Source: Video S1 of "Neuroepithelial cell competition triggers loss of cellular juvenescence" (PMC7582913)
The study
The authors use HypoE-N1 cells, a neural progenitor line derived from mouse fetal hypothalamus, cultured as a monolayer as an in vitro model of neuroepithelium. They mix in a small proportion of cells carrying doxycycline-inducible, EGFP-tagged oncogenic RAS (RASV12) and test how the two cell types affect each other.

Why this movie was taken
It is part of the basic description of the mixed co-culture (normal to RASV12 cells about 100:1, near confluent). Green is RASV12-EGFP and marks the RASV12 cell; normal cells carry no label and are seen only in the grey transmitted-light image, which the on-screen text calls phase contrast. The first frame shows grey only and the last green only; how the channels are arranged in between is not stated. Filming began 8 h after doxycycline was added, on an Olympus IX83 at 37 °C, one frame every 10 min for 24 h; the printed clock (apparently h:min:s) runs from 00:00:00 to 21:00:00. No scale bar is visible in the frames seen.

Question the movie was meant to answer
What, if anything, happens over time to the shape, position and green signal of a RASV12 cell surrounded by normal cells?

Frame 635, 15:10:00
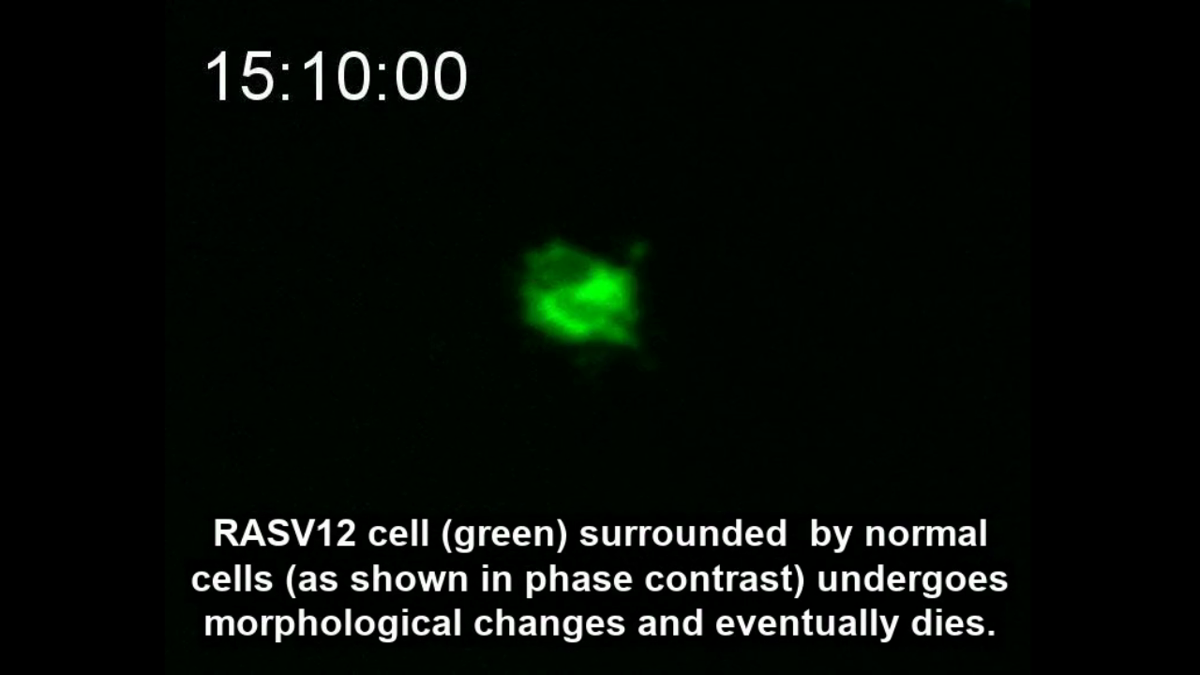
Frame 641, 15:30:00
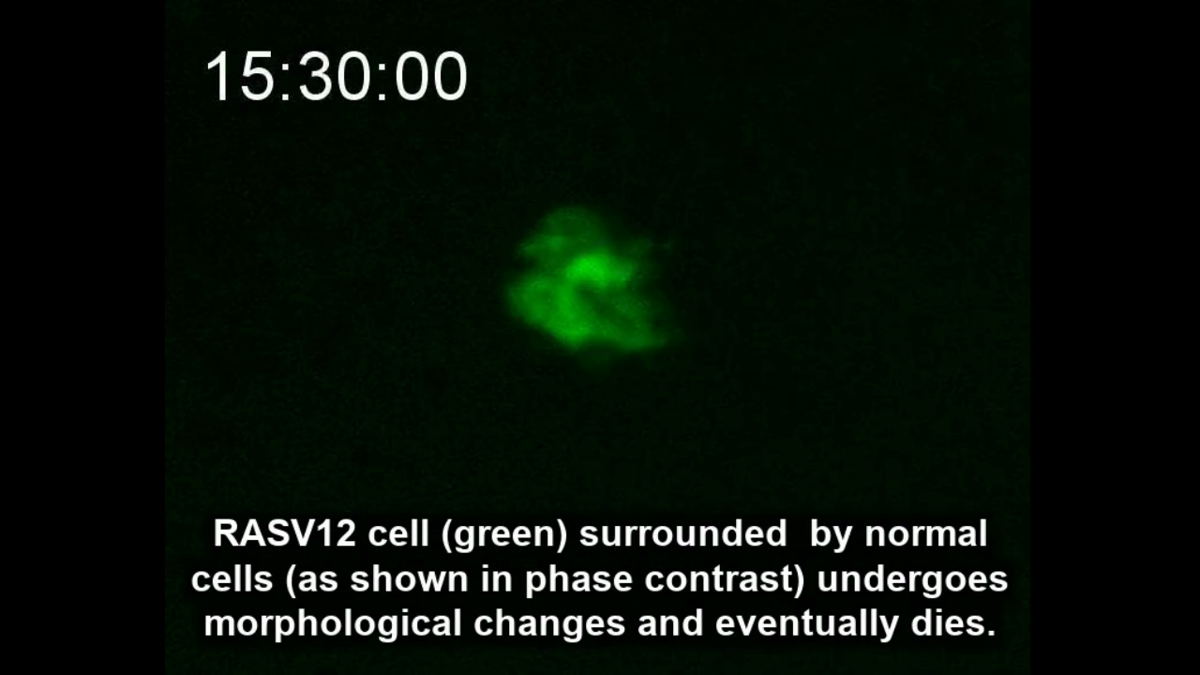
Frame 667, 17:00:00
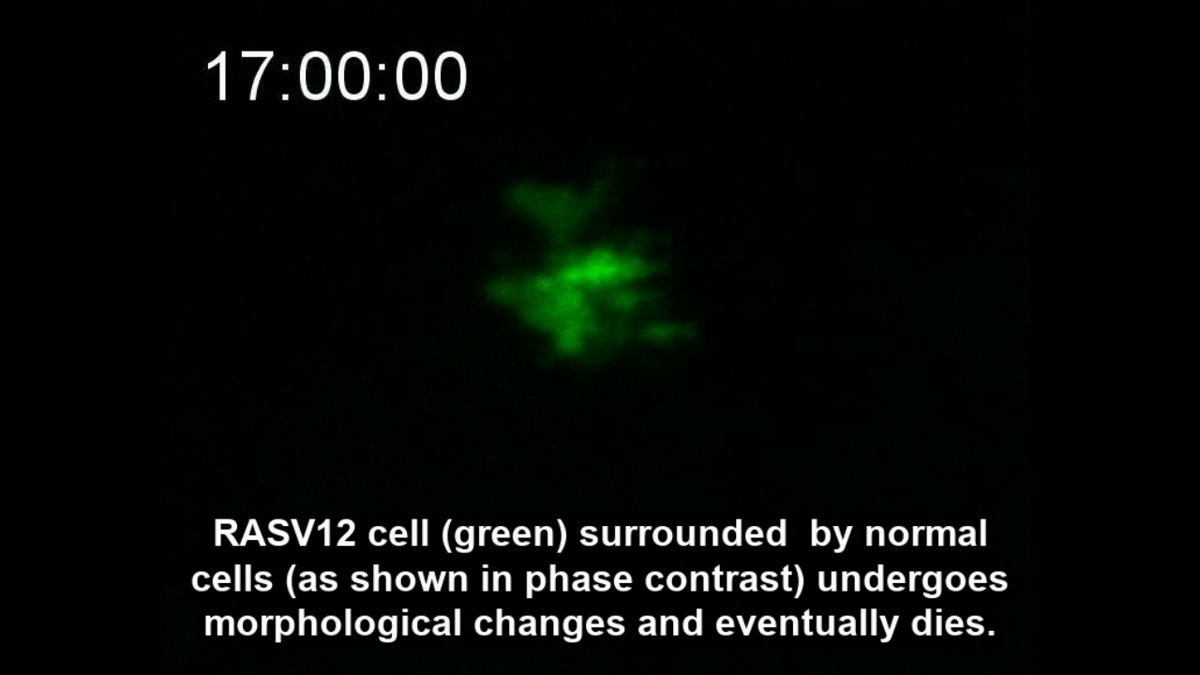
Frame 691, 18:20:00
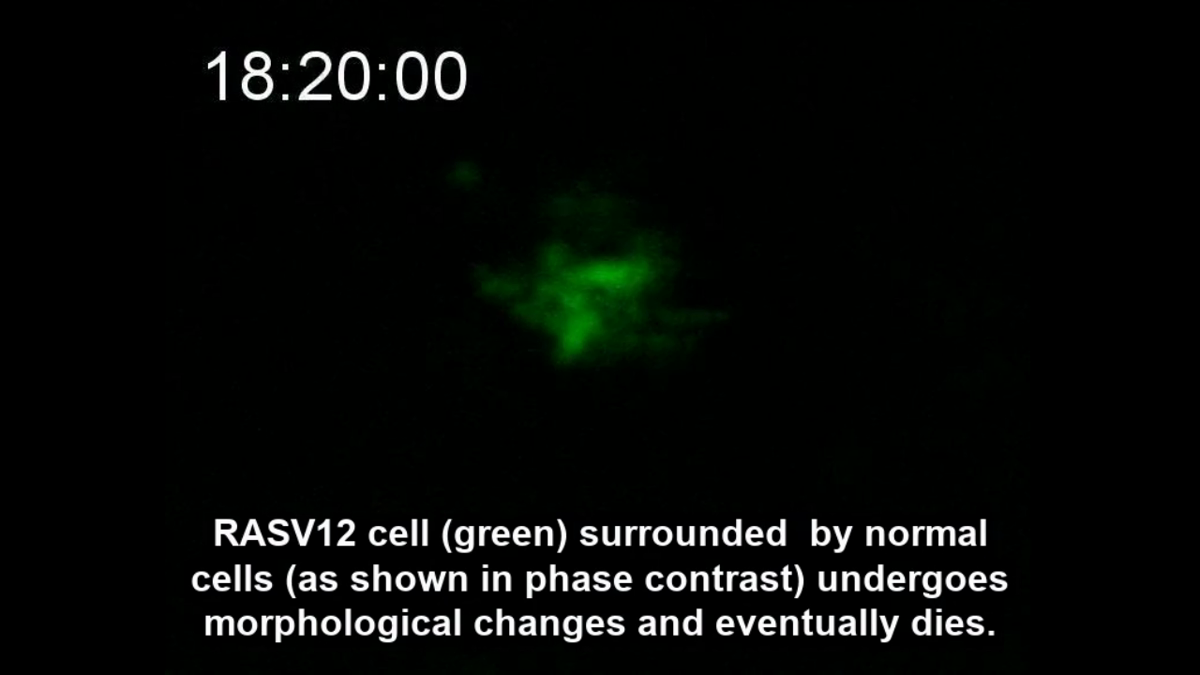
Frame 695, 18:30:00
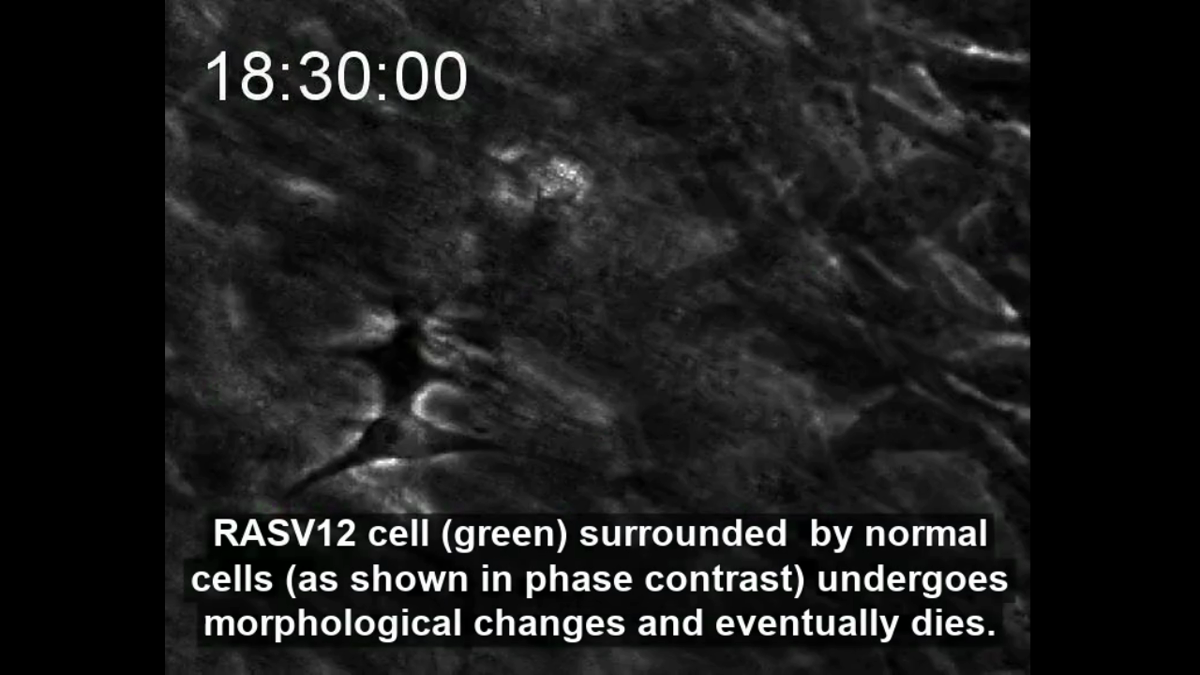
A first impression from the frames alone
The mutant is dismantled flat and in place over about six hours, without rounding up or visible extrusion. Seen: after 15:10 the RASV12 cell opens lobes, branches, sheds a piece and breaks into a bar, a lower clump, a sliver and puncta. The remains stay at the original site. Transmitted light at 18:30 shows no bright refractile ball over them and no hole in the sheet. Known: RASV12 cells in MDCK sheets are often extruded apically as whole cells, and classical apoptosis usually rounds and blebs within an hour or so. Inference: this progenitor sheet may remove a mutant piecemeal, by slow apoptosis, neighbour shredding, or repeated nibbling or engulfment of parts (trogocytosis-like). The background and caption give death, but not this route.

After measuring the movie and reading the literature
Dying mutant cell shrinks, breaks up and fades
In the one filmed cell, a cancer-gene-carrying cell surrounded by normal cells briefly compacts, breaks up where it sat and slowly fades, which fits the programmed death the paper already reports; whether neighbours pulled it apart or took up the pieces was not tested.

The tests that would decide how this cell was removed are missing: it carries no death marker, its neighbours are unlabelled, there is one focal plane and no control film. Everything below is one cell in one movie.

Seen: a RASV12 cell among unlabelled progenitors breaks up where it sat. In 20 distinct green images from 15:10 its centroid stays within or just beside its earlier range, and it turns into a bar, a clump, a sliver and puncta. Green is largely kept for about two clock hours, then falls to roughly a fifth of its value at 14:50.

Three parts of the first description need changing. First, the cell contracts. Its area drops by 29-30% in one image, more than in any of 48 earlier steps, and the following image jumps by 55-65% with a new lobe. This survives a threshold tied to brightness, so gain is not the cause. It is compaction and not a ball: the cell is more elongated than before (eccentricity 0.67, earlier maximum 0.53). Second, no refractile ball lies over the remains, but a bright granular patch appears just north, where the lobe extended; the authors' 21:00 phase image shows it too. Earlier brightness there means it could be a neighbour. Partial extrusion is not excluded, although the lobe is no blurrier than the body. Third, the clock advances over frozen images: the six hours may be little over three.

Some measurements do not help. Green varied by -33% to +61% between images before the event, so small early losses would be missed. A fixed-threshold count of pieces does not separate before from after. No grey image covers the break-up.

Best explanation, about 70%: ordinary apoptosis of an attached cell, then slow loss of debris. The paper's caspase-3, PARP and ZVAD data support apoptosis in other cells. Against it, the remains are bars and slivers, unlike the round corpses in Fig 6, and phagocytosis was only about 6% at 48 h, so uptake of these pieces is untested. Nibbling of a live cell is unlikely, since the first clear event is a whole-cell compaction. Neighbours tugging at a dying cell remain possible; fragments did not align with them.

The kind is known. The source paper reports rounding and fragmentation and plots this cell in Fig 1f. U2OS losers die before detaching, and zebrafish epithelium disperses and engulfs apoptotic targets. Only the timing and in-place course of one cell are left. Labelled neighbour membranes with stacks every minute or two would settle the route.

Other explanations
(a) Neighbours push or pull pieces of an already apoptotic cell; about 30% as a contributor, compatible with the best explanation. FOR: lobe and sliver extend outwards. AGAINST: late green axis -16 degrees versus +22 degrees for local grey texture (weak); blebs and retraction remnants would look alike. Needs labelled neighbours.
(b) Trogocytosis-like nibbling of a live mutant as the cause, about 5%. AGAINST: first clear event is a whole-cell compaction; green rises overall beforehand. Limit: with -33% to +61% flicker (for example 1.35M to 0.92M and back to 1.44M) small early losses would be missed.
(c) Partial extrusion or movement out of the focal plane, about 15%. FOR: new refractile patch next to the lobe. AGAINST: body position unchanged; the lobe is not blurrier than the body (local sharpness 0.033-0.050 versus 0.033-0.042 up to 17:30), which withdraws my first impression of a blurred lobe. Needs a stack.
(d) Secondary necrosis or lysis, about 10%. FOR: SYTOX-positive mutants in Fig 1c,d, late fading. AGAINST: no step loss at break-up, though membrane-bound EGFP could persist.
(e) Gain, bleaching or splice artefact as the whole story, under 3%: compaction survives an intensity-relative threshold.
(f) Viable thin cell merely covered by neighbours, under 3%: separated puncta and fading to 0.31M speak against it.

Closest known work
Nearest: PMC7582913 (source, opened), same cell, reports rounding then fragmentation, plus apoptosis and phagocytosis in other cells; left over are only timing, in-place position and one-image compaction in 1 cell. PMC4511643 (opened, passages): U2OS losers undergo apoptosis before detaching, in most cases with no prior detachment; same in-place death, different cells, no fragment detail. PMC13522565 (opened, passages): zebrafish epithelium engulfs large and fragmented apoptotic targets and pushes them about; in vivo, labelled. PMC4490561 (opened, passages): apoptotic monocytes fragment through beaded protrusions, which it did not find in neuronal or epithelial lines; a general parallel only. PMC6018119, PMC5794774, PMC7080752 (abstracts only): RasV12 cells apically extruded, the contrasting outcome.

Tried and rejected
Fragment alignment with neighbours: -16 versus +22 degrees, no alignment. Drift: grey shifts up to about 18 px in total (14 px on either axis), too small for the spread. Defocus: global sharpness does not fall and the northern lobe is no blurrier than the body, so my first reading of a dim, blurred lobe is dropped. Compaction as a gain effect: rejected, -30% with an intensity-relative threshold against 48 earlier steps. Fixed-threshold piece count: uninformative, up to 3 before and 1-3 after. Eccentricity went against 'rounding'. Trogocytosis search gave no matching case.

